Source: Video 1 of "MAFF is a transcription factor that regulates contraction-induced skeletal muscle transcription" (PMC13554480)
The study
The authors use CRISPR/Cas9 to knock out Maff, a small MAF transcription factor, in mouse C2C12 muscle cells. They compare these with control cells during differentiation into myotubes and under electrical pulse stimulation (EPS), an in vitro model of exercise.

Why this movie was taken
It is the control recording for the EPS experiment; a companion video shows Maff knockout cells. Control C2C12 cells carried a negative-control guide RNA and were put under EPS from day 6 of differentiation. The stated EPS settings are 20 V, 200 Hz, 5-ms pulse width, given as 1-s burst trains repeated for 10 cycles, over 24 h in total. Single panel, transmitted light on an optical microscope with a 10× objective and a camera adapter; no fluorescent marker is shown, and colours are not a reporter. The culture may contain both myotubes and unfused cells. No clock, scale bar or stimulus mark is visible in the frames supplied; frame interval, and when in the 24 h it was filmed, are not stated. Some frames are duplicates.

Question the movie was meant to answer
How do control cells behave during EPS; is there any movement, and if so where in the field and with what timing?

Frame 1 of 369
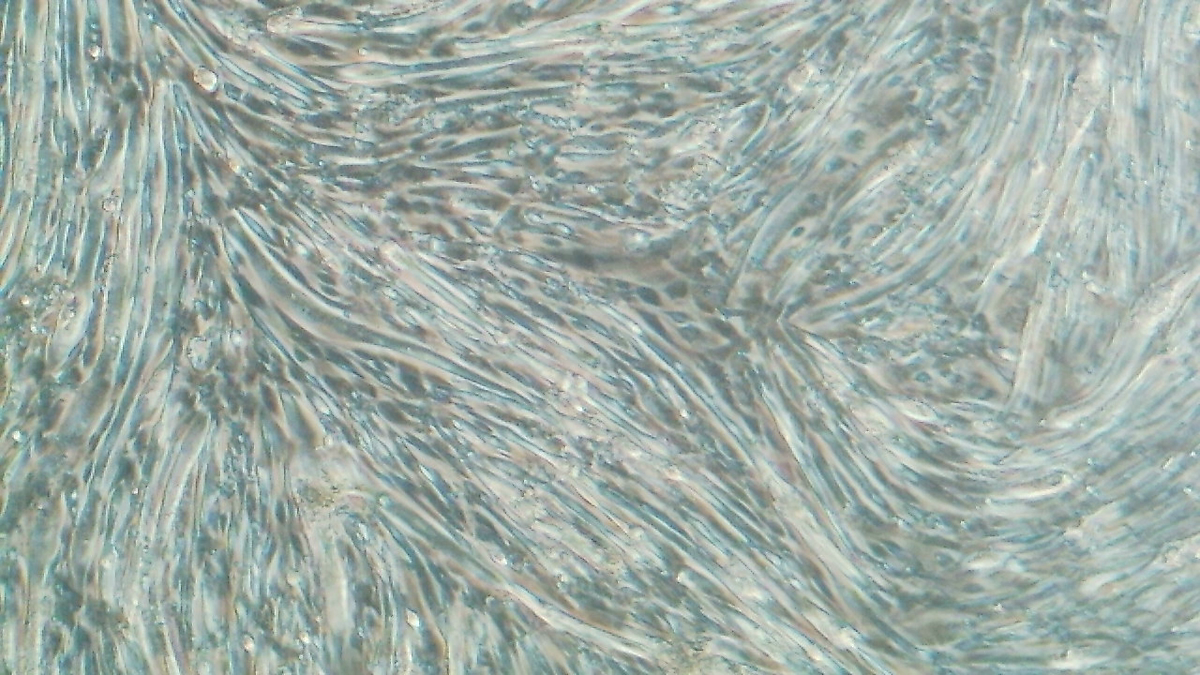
C2C12 myoblasts that leave the cell cycle line up and fuse into multinucleated myotubes, and by about day 6 of differentiation some of these are usually building sarcomeres. In a mature myotube, a field pulse depolarises the membrane, the voltage sensor Cav1.1 opens ryanodine receptors on the sarcoplasmic reticulum, and the released calcium lets myosin pull on actin. At 200 Hz, 5-ms pulses leave no gap, so unless polarity alternates each 1-s burst resembles one steady field. It might give a fused, tetanus-like shortening, or only a twitch at its start if sodium channels then inactivate. These control cells, with Maff intact, test whether the culture responds and which cells take part.

The culture is now a confluent, well-aligned sheet. Long, smooth, phase-bright cells, probably myotubes, run in parallel bundles that curve and meet at junctions where orientations clash, a pattern elongated cells commonly form when crowded. Shorter spindle-shaped or polygonal cells fill these junctions and the gaps between bundles; they are probably unfused, and would not be expected to contract. The few rounded bodies are probably dying or detached cells. Nuclei and striations are not resolved, so fusion and sarcomere assembly are inferred from shape, and one still frame cannot show whether any cell is contracting.

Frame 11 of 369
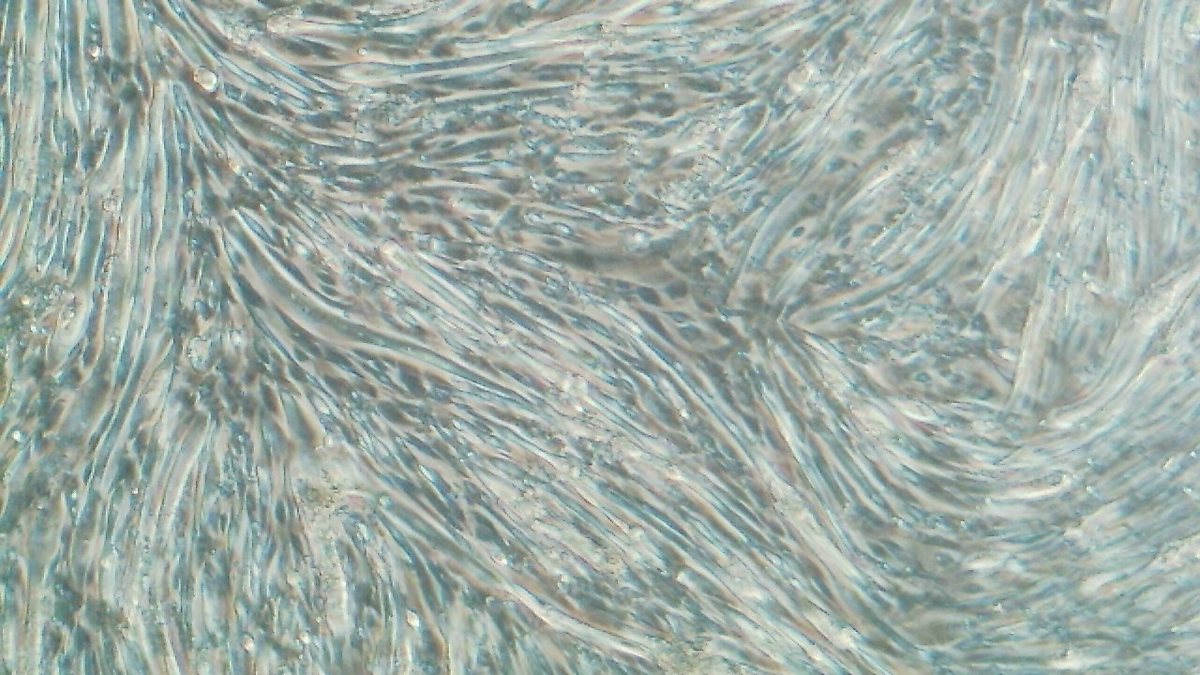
Several control myotubes relax together in this interval, so the recording opened with them already partly shortened. Through frame 5 the broad pale myotube below the granular clump is drawn up toward the clump, and by frame 6 its lower part has slid back. In the same step, smaller shifts along the cell axis are undone in the lower half of the central diagonal bundle and in bundles on the far side of the polygonal-cell junction. Such a return would be expected as SERCA pumps calcium back into the sarcoplasmic reticulum and cross-bridges detach, though no calcium reporter is present.

Most of the sheet does not move. The polygonal junction cells and the small rounded bodies stay in place, so the recoil belongs to particular myotubes rather than to drift of the culture. Because myotubes that lie far apart relax in the same image update, a shared cue such as the end of a pulse train is a reasonable guess, but a single relaxation cannot show it.

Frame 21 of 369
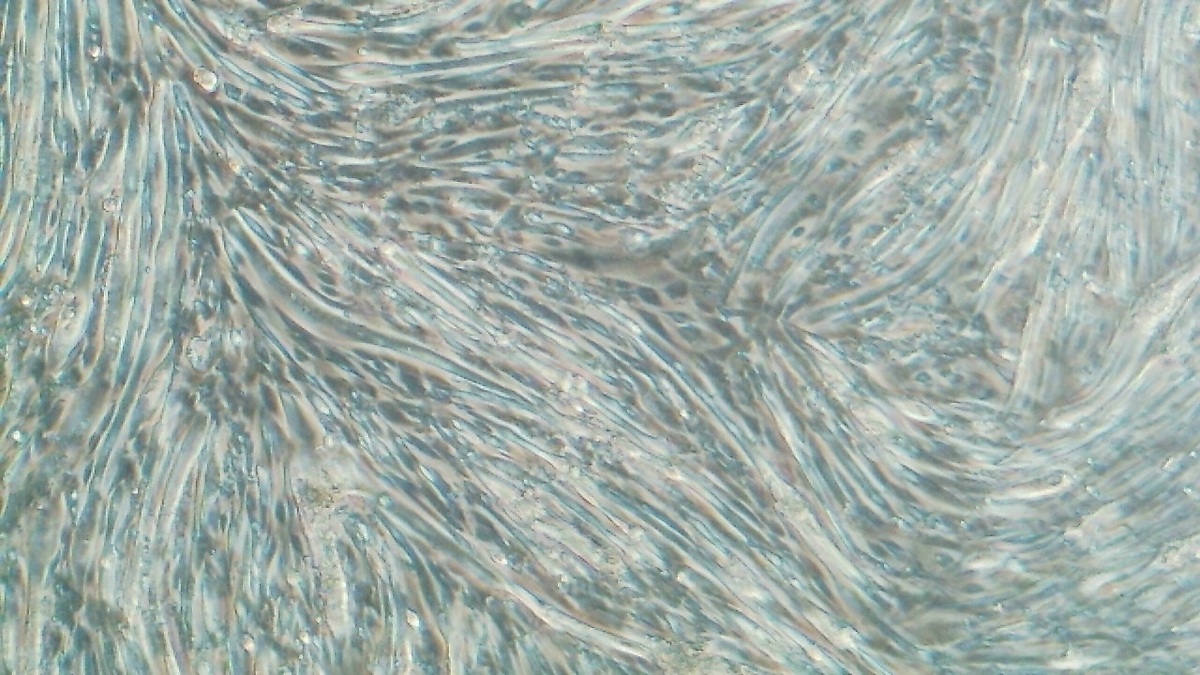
The control myotubes rest after their recoil, and no cell shortens over this interval. The pale myotube below the granular clump keeps its extended length apart from a very slight further lengthening, and the diagonal bundle and the bundles beyond the junction hold their places. This is the resting state against which the next shortening can be judged, with cytosolic calcium probably low.

Stillness of the clump and rounded bodies is not by itself evidence that neighbouring muscle is quiet. They also stayed put while the pale myotube was shortened at the start, so tension is probably carried by adhesions at the cell's ends and along its length rather than passed across the sheet. Rest has to be read from the myotubes' own contents, and these are stationary here.

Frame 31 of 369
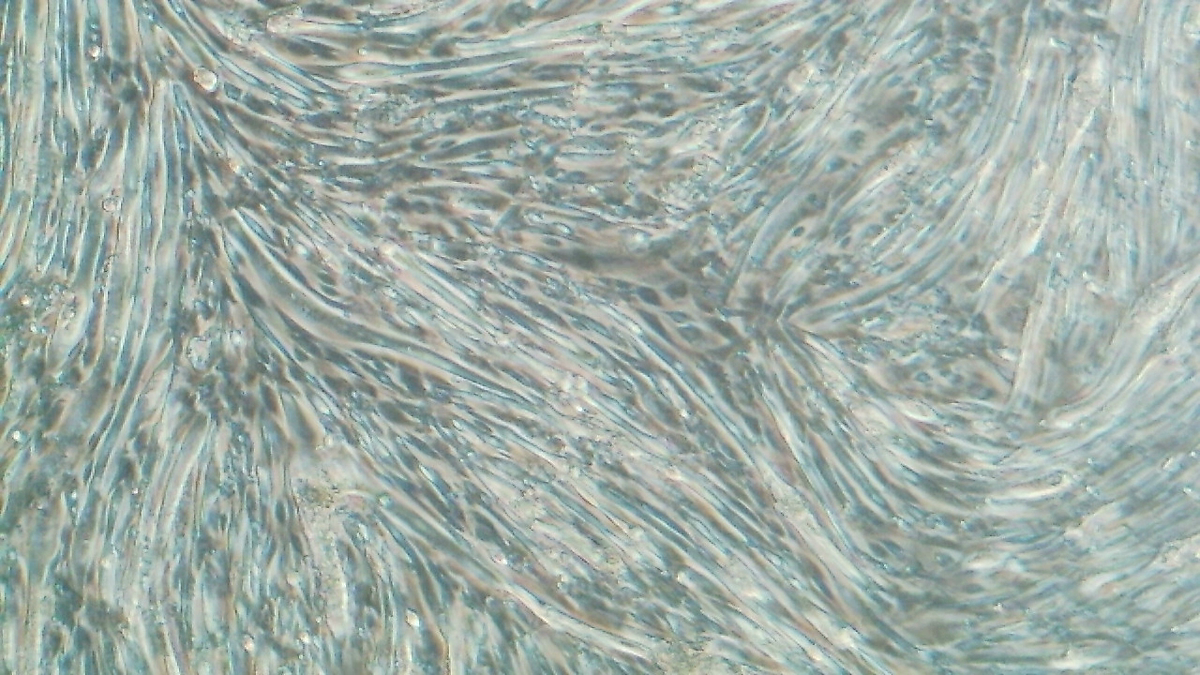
The control myotubes stay at rest up to the end of this interval, with no shortening or recoil in any bundle. In the vertical bundle, the fan of curved cells beside it and the central diagonal bundle, cell contents keep their places. The quiet since the opening relaxation has now lasted about 25 frames, roughly a second if the camera ran at 25 to 30 frames per second, which is a guess.

The unfused-looking cells at the junctions do not visibly crawl or change shape either. Migration and fusion usually take minutes to hours, so this is expected if the clip covers only seconds, and it means the sheet has no fast background drift that could be mistaken for contraction. The quiet fits relaxed muscle between stimuli, with myosin largely kept off actin by troponin and tropomyosin. Since these cells have already been seen to recoil, inability to contract is not needed to explain it.

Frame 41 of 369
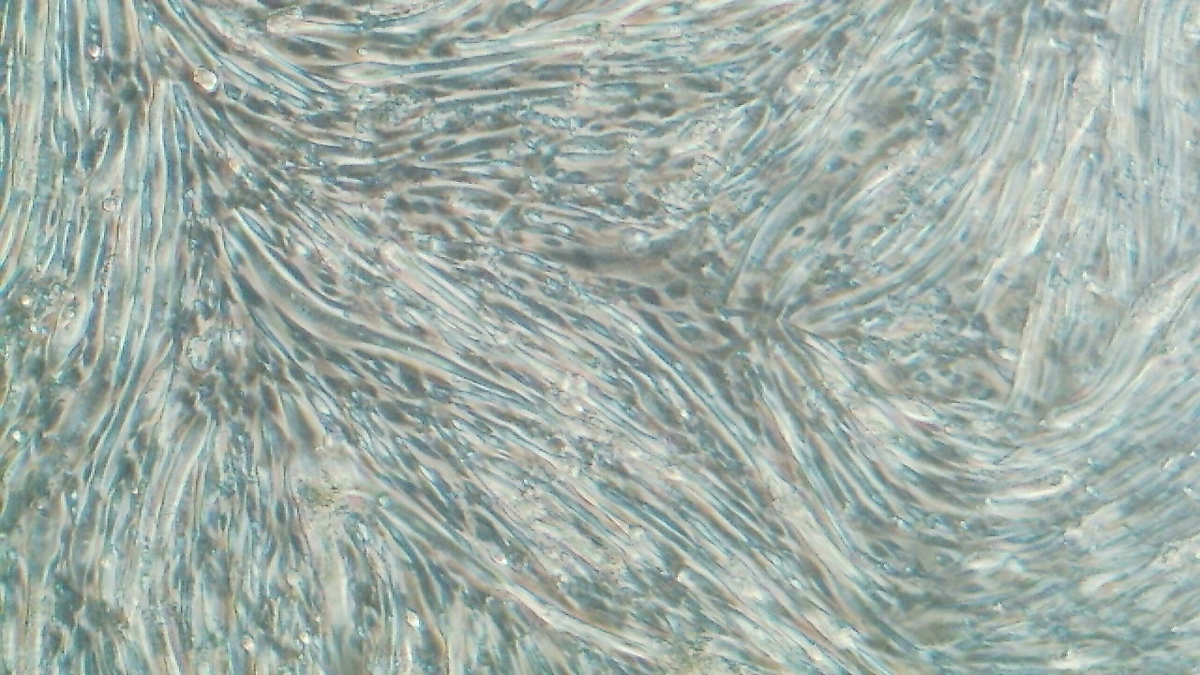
Many control myotubes now shorten, in two steps. At frame 32, myotubes in the middle and lower half of the central diagonal bundle, at the top of the vertical bundle and beyond the polygonal-cell junction shift along their own axes together. The pale myotube below the granular clump stays long until frame 38, when its lower part is drawn up toward the clump by much more than any other cell moves. All are still shortened at frame 41. Movement along the cell axis, in separate bundles of different orientation, is what sliding filaments would produce.

The junction cells and rounded bodies do not move, so this is neither drift nor a jolt to the dish. Near-simultaneous onset in cells that do not touch favours a shared trigger, most simply the field pulse, though no stimulus mark confirms it. The later start of the pale myotube may reflect slower calcium release or slack taken up before its free part moves. The image updates only about every six frames, so the size of this delay is uncertain.

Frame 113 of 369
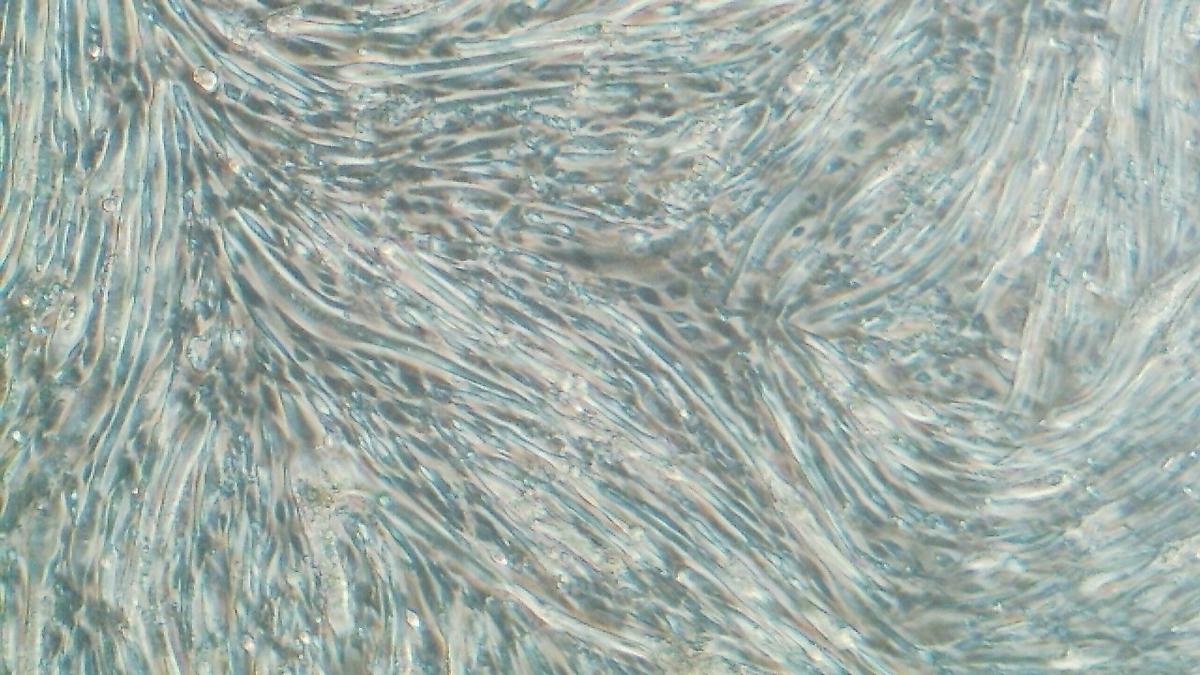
The control myotubes complete one contraction and go through another whole one. The shortening present at frame 41 is released by frame 45, first and most fully in the diagonal bundle, with the pale myotube below the granular clump settling last. After a quiet spell a new shortening starts weakly in the bundles at about frame 70 and is full at frame 77, when the pale myotube too is drawn up by about a tenth of its visible length. By frame 83 most of it is undone, and frames 96 to 113 show rest.

The two onsets lie about 38 to 40 frames apart, about 1.3 to 1.6 s at the guessed video rate, and the same bundles take part both times. Each contraction occupies only about a third of that cycle. It therefore looks like a twitch followed by a long rest rather than tension held throughout. A pulse-driven rhythm is the simplest reading, but two beats cannot exclude spontaneous activity.

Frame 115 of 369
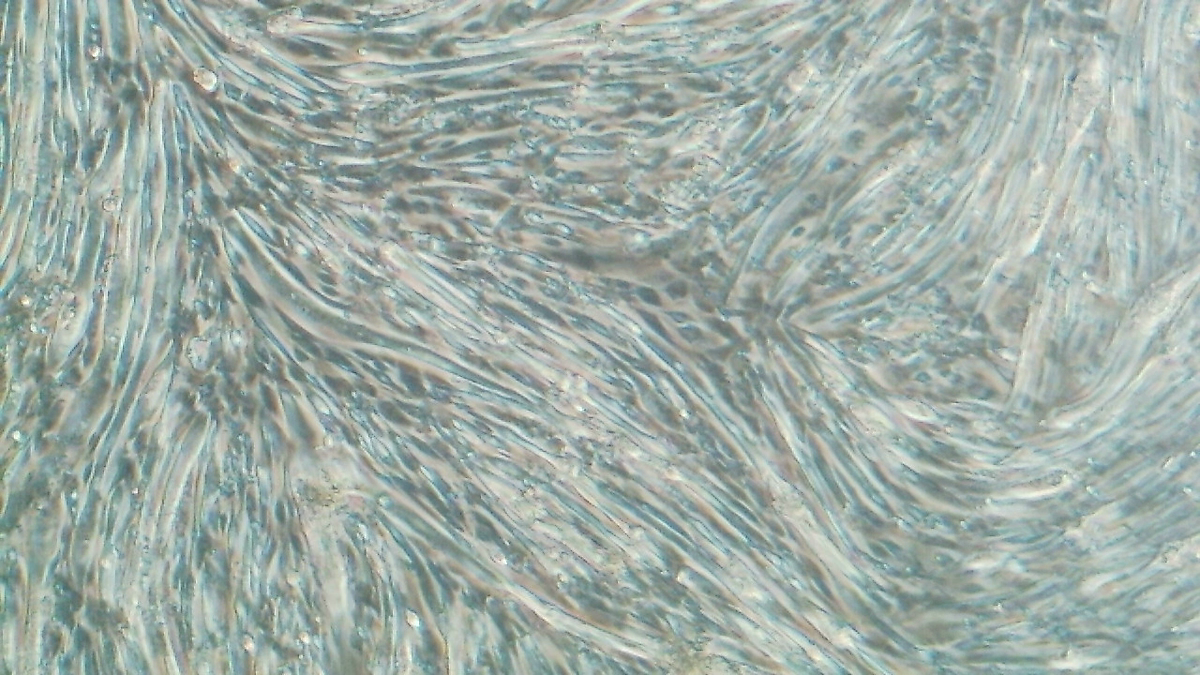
The next contraction begins across the culture within these two frames. At frame 115 the lower half of the central diagonal bundle, the myotubes at its middle, those at the top of the vertical bundle and those beyond the polygonal-cell junction are all displaced along their axes, and the pale myotube below the granular clump is well into its own shortening. The same cells took part in the previous beat, which suggests a fixed set of contractile myotubes. Those that stay still probably have fewer assembled sarcomeres or are unfused.

The onset comes about 38 frames after the last full shortening, so the rhythm now spans several beats. The image updates only about every six frames, so the apparent suddenness sets an upper limit on the rise rather than measuring it. Calcium release and cross-bridge cycling could easily fit within one such step.

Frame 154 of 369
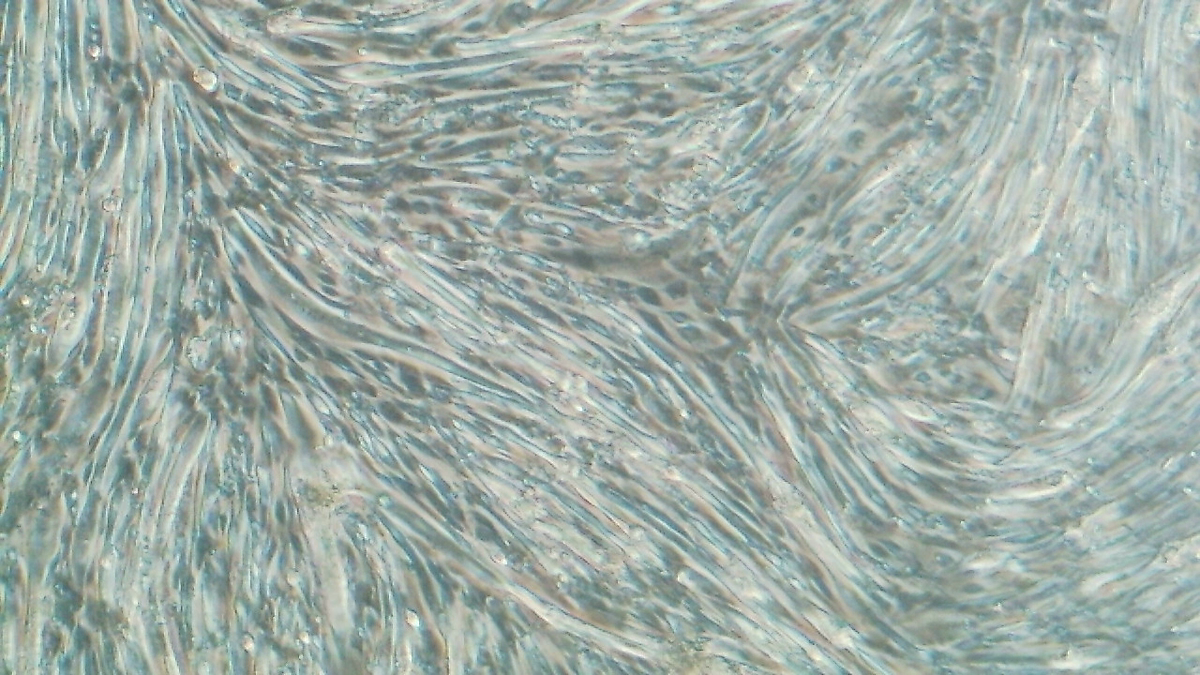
The control myotubes relax, rest, and begin another contraction by the end of this interval. From frame 122 the diagonal bundle and the bundles beyond the junction have lost most of their shortening and by frame 128 all of it. The pale myotube below the granular clump is still partly drawn up at 122 and needs about one more image update to settle. At frame 154 the bundles shorten fully again, while the pale myotube has barely started.

The pale myotube therefore begins later and relaxes later than the rest, as it did at frames 32 to 38. Slow calcium reuptake could delay relaxation, and weak coupling between membrane voltage and calcium release could delay onset. A compliant attachment that must stretch first is equally possible. Onsets at about 115 and 154 keep the spacing near 40 frames, so the timing appears to be set outside individual cells, probably by the stimulator.

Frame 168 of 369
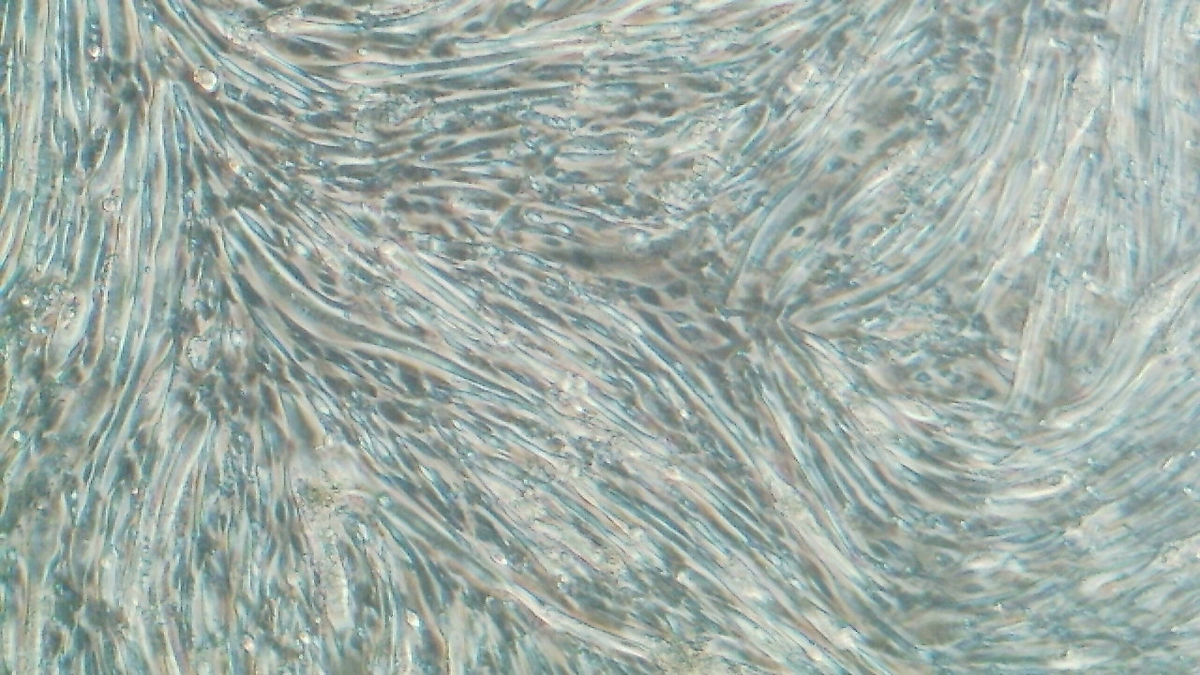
The contraction passes its peak in the bundles and reaches it in the pale myotube, and then both relax. At frame 160 myotubes of the diagonal bundle and beyond the junction have already lost a third to two thirds of their shortening. The pale myotube below the granular clump, nearly unmoved at 154, is now drawn strongly up toward the clump. By frame 167 the bundles are back at rest and the pale myotube nearly so.

This one beat shows the delay directly: one set of myotubes is relaxing while another is still short. If both receive the same pulse, the difference must lie in the cells, for example in calcium handling, sarcomere number or the stiffness of their attachments. The smoother look of the pale myotube's surface goes with its bulk movement, as granules slide along and probably shift in focus, and is not a change in texture alone. The rounded body beside the vertical bundle stays still.

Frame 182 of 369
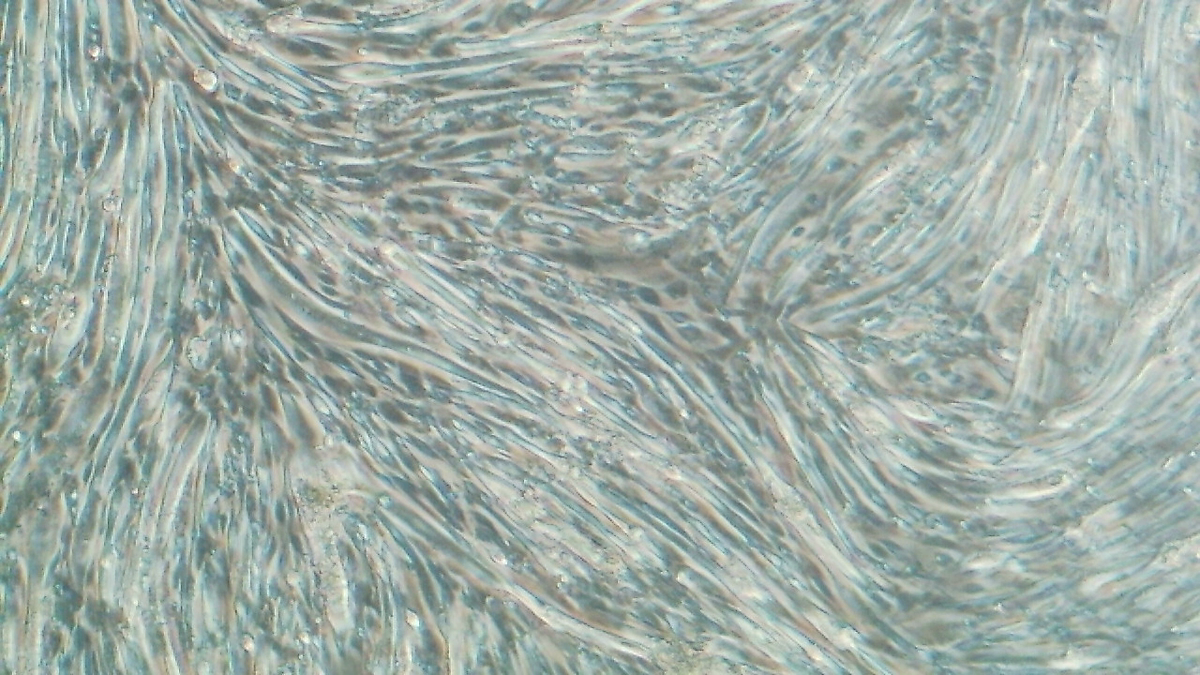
The control myotubes rest between beats, with no shortening or recoil in any bundle. The curved cells that sweep past the granular clump keep their bend, the diagonal bundle keeps its place, and the pale myotube below the clump stays extended. Its position changes by no more than the last small part of its relaxation.

A quiet period of this kind has followed each contraction so far and takes up roughly two thirds of the cycle. It would give SERCA time to clear calcium and let the membrane recover its excitability before the next stimulus, so contractions stay separate instead of fusing. Since the same myotubes were moving only a few frames earlier, this stillness is a phase of a working rhythm and does not suggest immature or injured muscle. Whether the field is off throughout the pause cannot be told without a stimulus mark.

